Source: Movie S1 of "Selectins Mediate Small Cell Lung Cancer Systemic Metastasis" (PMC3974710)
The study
The authors use the human SCLC line OH-1, in culture and xenografted into immunodeficient mice, to ask whether E- and P-selectin, adhesion molecules that leukocytes use to attach to vessel walls, play a part in metastasis.

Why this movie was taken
To watch circulating tumour cells inside living vessels. An anaesthetised pfp/rag2 mouse received TNF-α i.p. three hours earlier to induce E- and P-selectin on the endothelium. OH-1-LUC/mCherry cells were injected through a carotid vein catheter while mesenteric veins were imaged by fast resonant-scanning confocal microscopy (40x oil objective, 30 images per second). Red: mCherry, marking the injected tumour cells. Grey: reflected light, showing the tissue and vessels; the mouse's own leukocytes are not fluorescent. Single panel; printed clock 00 to 38 s; scale bar 50 µm. The field differs between the first and last frames; whether several recordings are joined is not stated.

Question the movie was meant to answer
How do circulating SCLC cells move in TNF-α-treated mesenteric vessels, and do they interact with the vessel wall?

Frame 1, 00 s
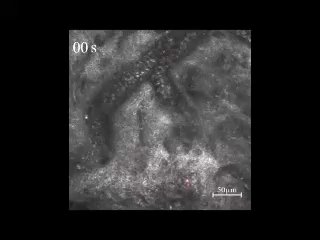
The mesenteric microcirculation here is a branching venule, roughly 40 µm across, whose limbs meet at a junction and cut dark channels through the more reflective tissue. Reflective particles in the lumen, probably red cells with some unlabelled leukocytes, show that the vessel holds blood. Venules are where leukocytes normally leave the circulation: inflamed endothelium displays E- and P-selectin, which bind sialylated, fucosylated glycans on passing cells. These bonds form and break fast enough under shear to slow a cell into rolling, and integrins can then arrest it. TNF-α three hours earlier should have put the endothelium in this state, though selectins are not visible here. The pfp/rag2 mouse lacks T and B cells and effective NK killing, but its myeloid cells can still compete for the wall.

The experiment asks whether OH-1 cells carry usable selectin ligands: non-binding cells should pass at blood speed, whereas binding cells should slow, roll or stop at the wall.

mCherry already marks a small spot near the junction and a close pair in the tissue away from it, perhaps in a smaller vessel. Each spot is only about 5 µm wide, so these may be cells cut by the optical section, or fragments. One frame cannot tell whether they are flowing, rolling or lodged.

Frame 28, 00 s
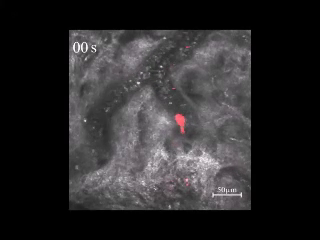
The injected OH-1 cells are now reaching this venule, and one of them brakes sharply instead of passing. They come up the right-hand limb toward the junction. First comes a small mCherry-positive body, about 8 by 15 µm, a cell or part of one: it follows the limb's inner wall at roughly 100 µm/s for a third of a second. It then crosses the junction at about 350–450 µm/s, if successive views show the same body, and slows and fades at the far corner.

The large body behaves differently. mCherry appears upstream in one view, and less than a tenth of a second later a body of about 18 by 34 µm fills the limb's mouth, implying some 500 µm/s if they are the same. Over the next quarter second it advances only about 10 µm (near 40 µm/s), while reflective blood particles ahead of it keep changing. It is probably a cell cluster, or a cell with a second one trailing upstream. Braking near the inner wall fits selectin tethering, but wall contact of a bulky aggregate or a narrow inlet could do the same. Whether it holds is not yet shown.

The pair in the tissue has not moved, so it is lodged or autofluorescent, not flowing.

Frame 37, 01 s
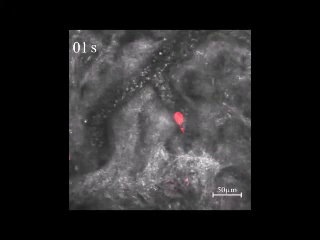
The large OH-1 body is still held back in the right-hand limb. It creeps only about 4 µm toward the junction in roughly a quarter of a second, about 15 µm/s, while the reflective blood particles just downstream are replaced between views and the two thin mCherry spots near the junction have gone. A body of this size moving so much slower than its surroundings is probably dragging on the wall. This speed is in the range known for selectin-mediated leukocyte rolling, but no rotation or stop-and-go stepping is resolved, so friction in a narrow inlet remains possible.

The leading part, about 16 by 22 µm, now looks smoother and rounder, and the trailing piece has thinned to a narrow neck with a small knob. That fits a cell pulled by flow against an upstream attachment, as in the membrane tethers of rolling neutrophils, or a small second cell or fragment being towed. A shift in the optical section could also thin it.

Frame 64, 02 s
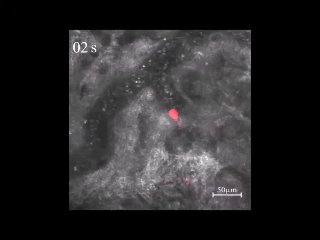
The large OH-1 body keeps travelling along the inner wall of its limb, but it is braking. It advances about 11 µm toward the junction and inward, with most of that distance covered in the first half-second (near 20 µm/s) and only about 2 µm in the rest. Reflective blood particles beyond it still change from view to view, and small mCherry spots near the junction appear and vanish, so the flow has not simply stopped. Uneven progress beside moving blood strengthens the case for wall adhesion, with bonds probably forming faster than they break. E- or P-selectin could supply them, but a bulky body wedging or rubbing against the wall would also slow.

The trailing piece thins further, and its tip has moved forward almost as far as the body. This weakens my earlier idea of a tether anchored at one fixed point; a towed fragment or a sliding membrane tail fits better, though a slight focus change may exaggerate the thinning.

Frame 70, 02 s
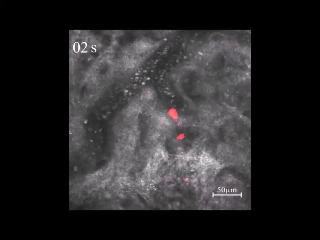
A second OH-1 cell is now arriving behind the slow one, giving a direct comparison between free and retained tumour cells. An mCherry-positive body about 14 by 10 µm, the size of a single cell, appears about 40 µm upstream in the dark channel that seems to feed the limb. It was absent one view earlier, so it either entered at blood speed (probably hundreds of µm/s or more) or rose from a deeper part of the vessel. Its slanted, ragged outline suits a cell moving while it is scanned, but one view gives no speed.

The first OH-1 body moves no more than about 1 µm in this brief interval, too little to separate from tissue shift, so it remains retained. The link to its trailing knob has faded to a gap, from thinning, detachment or a focus change.

The newcomer could test the cause of retention: passing freely would argue against a plugged inlet and favour adhesion, while stalling behind the first cell would favour obstruction or cell–cell contact.

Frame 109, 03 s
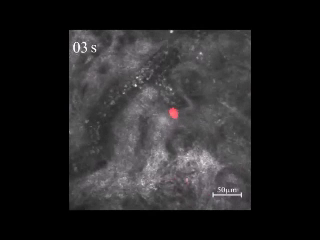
The large OH-1 body has gone from creeping to holding still, while the second OH-1 cell moves up beside it. Within about 0.07 s the newcomer's leading edge advances some 24 µm, roughly 350 µm/s, and the cell is stretched by its own motion to about 35 by 13 µm as it draws level with the trailing knob, on the outer side of the limb. One view later it is gone. It therefore did not queue behind the first cell, which favours a free transit through lumen that is still open, although its last stretch past the body was not seen and it may have left the optical plane.

Over the same second or so the retained body shifts no more than about 1 µm against the tissue on either side of it, and reflective blood particles just beyond it keep being replaced. Two tumour cells in one limb thus differ in speed by more than a hundredfold. Leukocytes rolling on selectins can pause like this when several bonds load at once, and lasting arrest usually needs integrins; which of these, if either, holds this cell is unknown. Wedging of a larger body at the inlet remains possible.

The trailing knob faded on and off, then vanished as the tissue's focus shifted, so its loss is not evidence of detachment.

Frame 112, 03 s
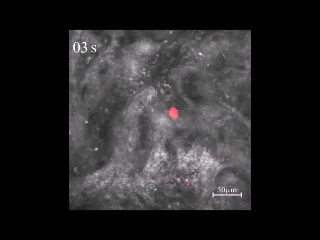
The OH-1 body stays held at the inner wall of its limb, with blood still moving past the junction. Across these views it shifts by only about 1 µm, within tissue movement, while the reflective blood particles just downstream rearrange from one view to the next. The pause therefore continues, which fits a cell whose wall bonds are carrying the drag, although wedging is not excluded. Its outline lengthens by perhaps 2 µm along the limb, but the vessel wall and surrounding tissue also change in focus, so this is not good evidence of stretching by flow.

A faint mCherry speck returns about 20 µm upstream of the body, where the trailing piece had been. This supports the earlier caution that the piece had left the optical plane rather than detached, though whether it is still joined cannot be seen.

Just downstream, reflective particles outline a darker round object about 10 µm across, with faint mCherry specks beside it. It could be an unlabelled leukocyte or merely a gap between blood cells.

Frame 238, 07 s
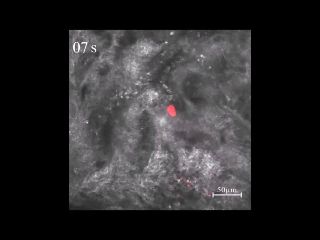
The OH-1 body holds for less than a second more, then creeps slowly forward again along the inner wall. It stays within about 1 µm until about 04.5 s, then advances some 7 µm toward the junction over the next three to four seconds, near 2 µm/s, measured against the tissue on either side of the limb. The hold therefore lasted only about two seconds and gave way gradually rather than in one step.

Blood flow is fast by comparison. Two other mCherry-positive bodies shoot up the opposite limb, each seen in only one or two views; if those views show the same bodies, they travel at about 1 mm/s or slightly more, hundreds of times faster than the retained one. Blood particles also keep rearranging at the junction.

Creep, a hold of about two seconds and slow renewed creep suit reversible bonds, probably breaking at the upstream edge under drag while others form, and argue against firm integrin-type arrest so far. A bulky body working through a tight inlet could behave likewise; its slight narrowing fits either. The dark round object downstream is no longer recognisable, so it was not a stably adherent leukocyte in this plane.

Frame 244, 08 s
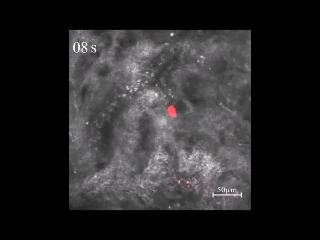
The OH-1 body shows no resolvable movement at the inner wall in this fraction of a second. It appears to move back by about 1–2 µm, but fixed reflective spots in the tissue shift the same way by the same amount. At its recent creep of about 2 µm/s it would cover only about half a micrometre here, so the interval cannot tell a new hold from continued creep. It does show that the body has not broken into free flow. Its outline, about 15 by 21 µm, is also unchanged.

Blood keeps moving past it: reflective particles, probably red cells, rearrange at the junction in every view and at times string out along the outer side of the opposite limb. A dark space nearly 20 µm wide is now clearer between the body and the limb's outer wall. If this is open lumen, it weakens the wedging explanation and favours attachment on one side, but it could be an unlabelled cell or a different focal depth.

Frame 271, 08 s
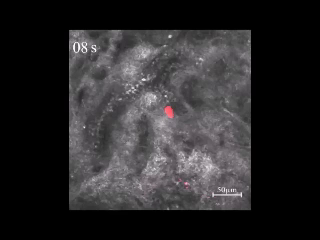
The OH-1 body keeps slipping along the inner wall, slightly faster than before. Over most of a second the whole mesentery shifts and deforms, but tissue on both sides of the limb gives the same answer: the body advances about 3 µm toward the junction, near 4 µm/s. That is still a tiny fraction of the speed of freely carried cells, so the wall is carrying most of the drag, with bonds perhaps now failing more often than they are replaced. Its length stays near 21 µm, so drag is not visibly stretching it.

Perfusion continues past the junction: reflective blood particles, probably red cells, are rearranged in every view and now form a curved file along the outer side of the opposite limb. The dark space beside the tumour body persists as the focus changes and is bounded outside by what looks like vessel wall. That makes open lumen more likely and simple plugging less so, favouring one-sided wall adhesion, though it does not show that selectins supply the bonds.

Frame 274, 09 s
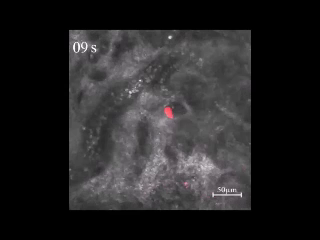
The OH-1 body stays at the inner wall: it shifts by less than about 1 µm in these views, a tenth of a second, which its recent slow slip of a few µm/s would also give, so nothing new can be said about its hold. It has not been swept off. Reflective blood particles have meanwhile rearranged at the junction and along the opposite limb, so the wider venule is still perfused.

The body now looks slightly more drop-shaped, about 13 by 22 µm, broad downstream and narrowing upstream. Rolling leukocytes take this form when flow pulls them against bonds at their rear, and the same may be happening here, but the tissue has also changed focus, and a different slice through the body could give the same outline.

The dark space beside it has sharper borders and appears closed at its upstream end, probably where the limb leaves the optical plane. I see no blood particles clearly crossing it, so my case for open lumen there, and against plugging, is weaker than I suggested.

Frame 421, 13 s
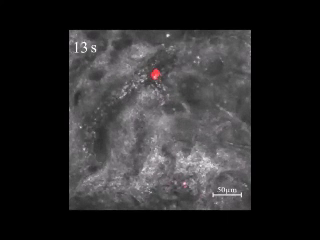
The OH-1 body speeds up from its slow creep and moves steadily out of the limb into the venule junction, in a way that resembles rolling. Relative to the tissue it travels roughly 65 µm, at about 10–15 µm/s along the limb, slowing to near 4 µm/s for half a second at about 12 s, and reaching near 30 µm/s in the last half second as it enters the wider lumen. Reflective blood particles are still replaced between views, so it probably remains slower than the blood. A body freed from a tight inlet should be swept away, so this slow exit makes plugging a weaker sole explanation and favours continued wall bonds, perhaps to E- or P-selectin. Wall contact is not resolved at the junction, though, and local flow there may be slow.

The body also rounds up, from drop-shaped to about 16 by 20 µm, as expected if drag on rear attachments or confinement has eased; rotation showing another face is possible. Blood particles now line the limb behind it, supporting perfusion there.

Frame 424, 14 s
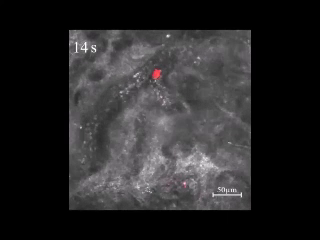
The OH-1 body is at the mouth of the junction, and no change in its motion can be read from so short an interval. In about a tenth of a second it shifts by only 1–2 µm against the tissue; at its recent speed it would cover about 3 µm, and single steps of this length vary that much while it travels. So this is not evidence that it has stalled. It is still far slower than a freely carried cell, although wider lumen now surrounds it.

Reflective particles, probably red cells, are rearranged in both limbs, so blood is moving around it. Slow passage in open lumen cannot be wedging in the narrow limb, which favours adhesion. However, no side-wall contact is visible, so any attachment would have to lie above or below this optical plane, and slow local flow where the limbs meet could also contribute.

The body looks more angular, about 15 by 18 µm; rotation could do this, but so could scanning a different slice. Blood particles trail through the limb it vacated, so that path remains perfused.

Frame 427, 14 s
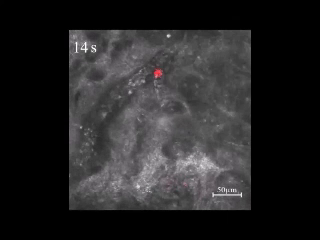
The OH-1 body keeps moving through the junction. In about a tenth of a second it advances some 2–4 µm away from the limb it left and toward the venule beyond, which corresponds to roughly 20–40 µm/s, the pace at which it entered. It is therefore still travelling, but at a small fraction of the speed at which other tumour cells crossed this junction. That fits a cell dragging on bonds, perhaps to E- or P-selectin on the vessel wall above or below this plane, though so short a step says little on its own.

Blood continues around it: reflective particles, probably red cells, have regrouped in the opposite limb, while those in the vacated limb have thinned to a narrow file ending just behind the body. Red cells lining up behind it could also mean slow, converging flow, so a locally slow stream remains a real alternative.

The body is rounder, about 15 by 16 µm, and its mCherry is patchier, but the lodged pair in the tissue dims too. A focus change therefore explains this better than rotation or damage.

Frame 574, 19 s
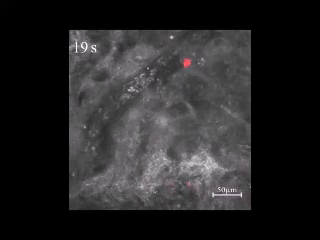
The OH-1 body crosses the junction and slows again along the wall of the venule beyond it, the clearest rolling-like behaviour so far. Against the tissue it covers about 50 µm: roughly 25 µm in the first three-quarters of a second, near 30 µm/s; then a brake to about 3–4 µm/s for around a second as it reaches the far wall; then steady travel at about 6–9 µm/s. Slowing just as it meets a wall fits bonds forming at new contacts. In mouse mesenteric veins, leukocytes roll at about 60 µm/s without an added stimulus and near 7 µm/s after LPS, slow rolling attributed to E-selectin (PMC3919751); that ligand is plausible here but untested.

The body now follows the edge of the dark lumen, so wall contact looks likelier. Slow flow where the limbs meet may have contributed at the junction, but cannot explain continued slow travel well beyond it. Blood particles keep rearranging in both limbs, so the venule remains perfused. The body's size is little changed, about 15 by 17 µm, and rotation remains unresolved.

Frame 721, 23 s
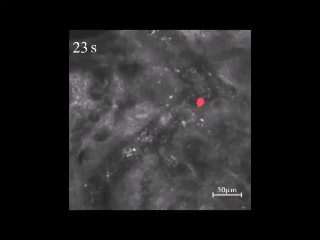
The OH-1 body keeps moving along the venule wall beyond the junction, in stop-and-go rolling rather than free flow. Against fixed tissue it covers about 44 µm in some four seconds: roughly 9 µm in the first second, a near-halt in the next, then about 20 and 14 µm/s, and almost no movement at the end. Reflective blood particles beside it are replaced between views, so perfusion continues. Bonds that carry the load, fail and re-form farther along would produce this rhythm; TNF-α-induced E- or P-selectin could supply them, but ligand and receptor remain untested.

The observers have shifted the field to follow the cell, so its apparent backward jump is not reversed flow. The new view shows more perfused lumen ahead, with the cell still along the same edge. Repeated pauses this far from the inlet make wedging there an inadequate explanation, although slow near-wall flow could contribute. The body stays compact, about 14 by 16 µm, and rotation is still unresolved.

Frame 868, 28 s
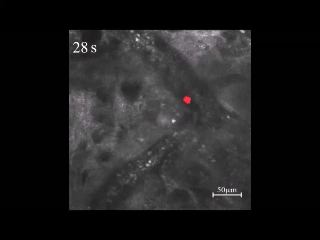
The OH-1 body keeps rolling intermittently around the bend of the venule and into its next stretch, still without joining free flow. After allowing for the repositioned field, it travels about 50 µm in some five seconds: little movement in the first second, then a run that quickens from about 10 to about 25 µm/s, slowing to a few µm/s at the end. Reflective blood particles are replaced beside it, so the vessel is still perfused.

The body also changes sides, from the outer edge of the bend to the inner wall beside the rounded tissue wedge. Mid-course its mCherry shrinks to a dim, patchy remnant and then recovers to about 14 µm across, so it left and re-entered the focal plane rather than broke up. It may have rolled over the vessel's roof or floor, where selectin bonds could form out of view; a slow drift across the lumen is also possible. The recurring slow phases favour repeated wall adhesion, but do not identify E- or P-selectin as the cause.

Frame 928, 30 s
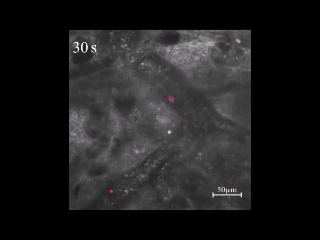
The OH-1 body continues its stop-and-go travel, now along the inner wall of the stretch beyond the bend. Against fixed tissue it covers about 29 µm in two seconds: it starts near 6 µm/s, speeds up to about 20 µm/s, nearly stops for a fraction of a second, then moves on. Blood particles farther along this stretch rearrange between views, so the cell is in a perfused vessel. Renewed hesitation beside a wall, well past the bend, fits bonds that fail and re-form, although slow near-wall flow could contribute and the selectin link remains untested.

Its mCherry shrinks to a dim, patchy remnant, most likely because the cell is leaving the optical plane as the tissue focus changes, rather than breaking up.

Meanwhile, small mCherry-positive bodies appear in single views in the limb across the tissue wedge, the latest about 6 µm wide. The earlier ones are gone within a third of a second, consistent with free transit, but fragments or out-of-plane movement are possible.

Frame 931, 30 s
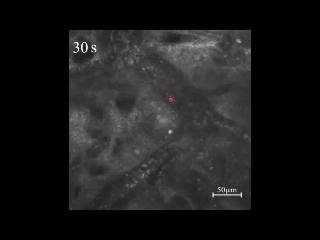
The OH-1 body lies at the inner wall of the stretch beyond the bend, and this interval is too brief to show whether it is pausing. It shifts by no more than about 2 µm relative to a nearby fixed tissue spot in a tenth of a second; its recent pace of about 10 µm/s would give only 1 µm. It is plainly not being swept off, which is what wall bonds would produce, but slow near-wall flow would look the same here. Its mCherry becomes somewhat stronger and more compact while still patchy, supporting a partial return to the optical plane rather than break-up.

In the limb across the tissue wedge, blood is still moving: reflective particles, probably red cells, have rearranged. The 6 µm mCherry-positive body there is gone from its place. That fits free transit beside a retained cell, although the small body may have left focus or been a fragment.

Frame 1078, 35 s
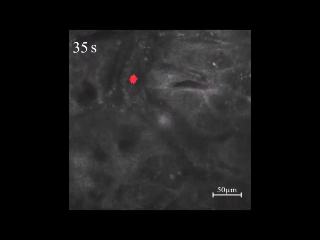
The OH-1 body crawls on, then speeds up before and through the point where the venule joins another channel, so the wall now holds it less strongly. Measured against the tissue, because the field was repositioned to follow it, the cell moves at about 10 µm/s until 32 s and about 15–30 µm/s until 34 s, still along the inner wall. It then accelerates to roughly 60–75 µm/s through the junction and into the next channel.

Higher shear where streams merge probably breaks bonds faster than they re-form, although the cell had begun to quicken upstream of the junction. Fast rolling on selectins is possible, but by the end the cell lies well inside the lumen with no side wall in contact. It may be rolling on the roof or floor, or drifting free in slow flow.

A second mCherry-positive body appears about 50 µm ahead of it in a single view at 31 s, in the same channel, as expected for a tumour cell or fragment carried freely past the slow one.

The slow cell's mCherry fades almost to nothing near 32 s, when the tissue also goes out of focus, and recovers to a bright, compact body about 14 by 16 µm. That confirms that the patchy remnant was an intact cell out of focus.

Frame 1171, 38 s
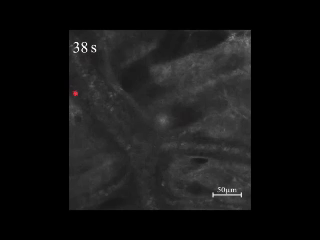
The OH-1 body has lost its stop-and-go rhythm and is now carried quickly down the draining venule. Measured against the tissue, because the field is moved to follow it, the cell covers roughly 330 µm in about three seconds and makes no resolved pause, though its speed is uneven. It runs at around 100 µm/s to about 37.5 s. It then fades to a faint spot that keeps to the vessel's margin at some 50–90 µm/s. In the last fifth of a second it brightens to about 10 µm wide beside the core of reflective blood particles and moves at roughly 300 µm/s. The faint spot links the two bright phases, so this is probably one cell throughout.

The slower stretch at the margin could be brief rolling, and the final burst its release, or the cell may simply have moved between slow and fast layers of flow. Higher shear beyond the junction has probably outpaced bond formation. About 90 µm/s is still within measured leukocyte rolling when P-selectin binding is weakened, in mouse venules whose centreline blood moves at over 1 mm/s (PMC3102115); 300 µm/s here is more likely free flow near the wall.

The movie therefore shows reversible retention, strongest upstream, without lasting arrest or extravasation. That resembles selectin-type rolling, but no selectin was blocked here to prove it.

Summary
TNF-α-inflamed venules should display E- and P-selectin, whose rapidly forming and breaking bonds can slow passing cells that carry suitable glycans. Here, one mCherry-positive OH-1 body, a cell or small cluster, enters a side limb at 00 s, brakes abruptly and creeps along its inner wall at about 20 µm/s. It holds still for about two seconds (02–04 s), then creeps at 2–4 µm/s until 09 s. Meanwhile a second OH-1 cell draws level at about 350 µm/s and disappears, and others pass in the opposite limb at about 1 mm/s. The slow body leaves the limb at about 10–15 µm/s, crosses the junction at 13–14 s at about 30 µm/s, brakes at the next wall and travels along it at 6–9 µm/s until 19 s. From 19 to 30 s it alternates halts with runs of roughly 10–25 µm/s and rounds a bend, while the observers shift the field to follow it. It speeds up from 32 s, to 60–75 µm/s where channels join and about 100 µm/s beyond, with a final burst near 300 µm/s at 38 s. Adhesion probably balanced drag upstream and lost to stronger flow downstream. No lasting arrest or extravasation is seen.

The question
The movie answers partly. It shows clearly that an OH-1 body can travel slowly and intermittently in a perfused, TNF-α-treated venule: the views at 00–09 s show braking and retention, and those at 14–30 s show repeated slow phases beyond the inlet. Other mCherry-positive bodies crossing the same vessels at hundreds of µm/s or more give a comparison within the movie. Wall interaction resembling rolling is the best explanation, because wedging in the first limb cannot account for slowing well downstream. Slow near-wall flow remains possible; the blood itself was not tracked and rotation was not resolved. The views at 32–38 s show that retention was reversible. One slow body, without an unstimulated control or selectin blockade, cannot show how common this is or that selectins cause it.

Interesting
First, the body speeds up on approaching and passing the merging channel (32–38 s). Retention may have a shear limit, or the downstream endothelium may carry less selectin. I am confident of the acceleration, not its cause. Velocimetry with selectin staining, plus flow-chamber shear ramps, could separate these.

Second, the body slows repeatedly but never arrests firmly, and most other tumour cells pass without slowing visibly. OH-1 may lack active integrins or suitable chemokine signals, and cells may differ in selectin ligands; moderate-to-low confidence, since only 38 s was seen. Integrin and ligand profiling, and integrin activation or blockade during longer imaging, would test this.

Third, small mCherry specks mostly come and go in single views, but a pair lingers for about a second at a corner of the first junction (19–20 s); the large body trails a piece early on (00–03 s) and later measures about 14 by 16 µm. Fragments may be shed under shear and held, or a small cluster may have separated; confidence is low, because focus changes could produce both. Fast volumetric imaging with membrane and nuclear labels would distinguish cells, fragments and tethers.

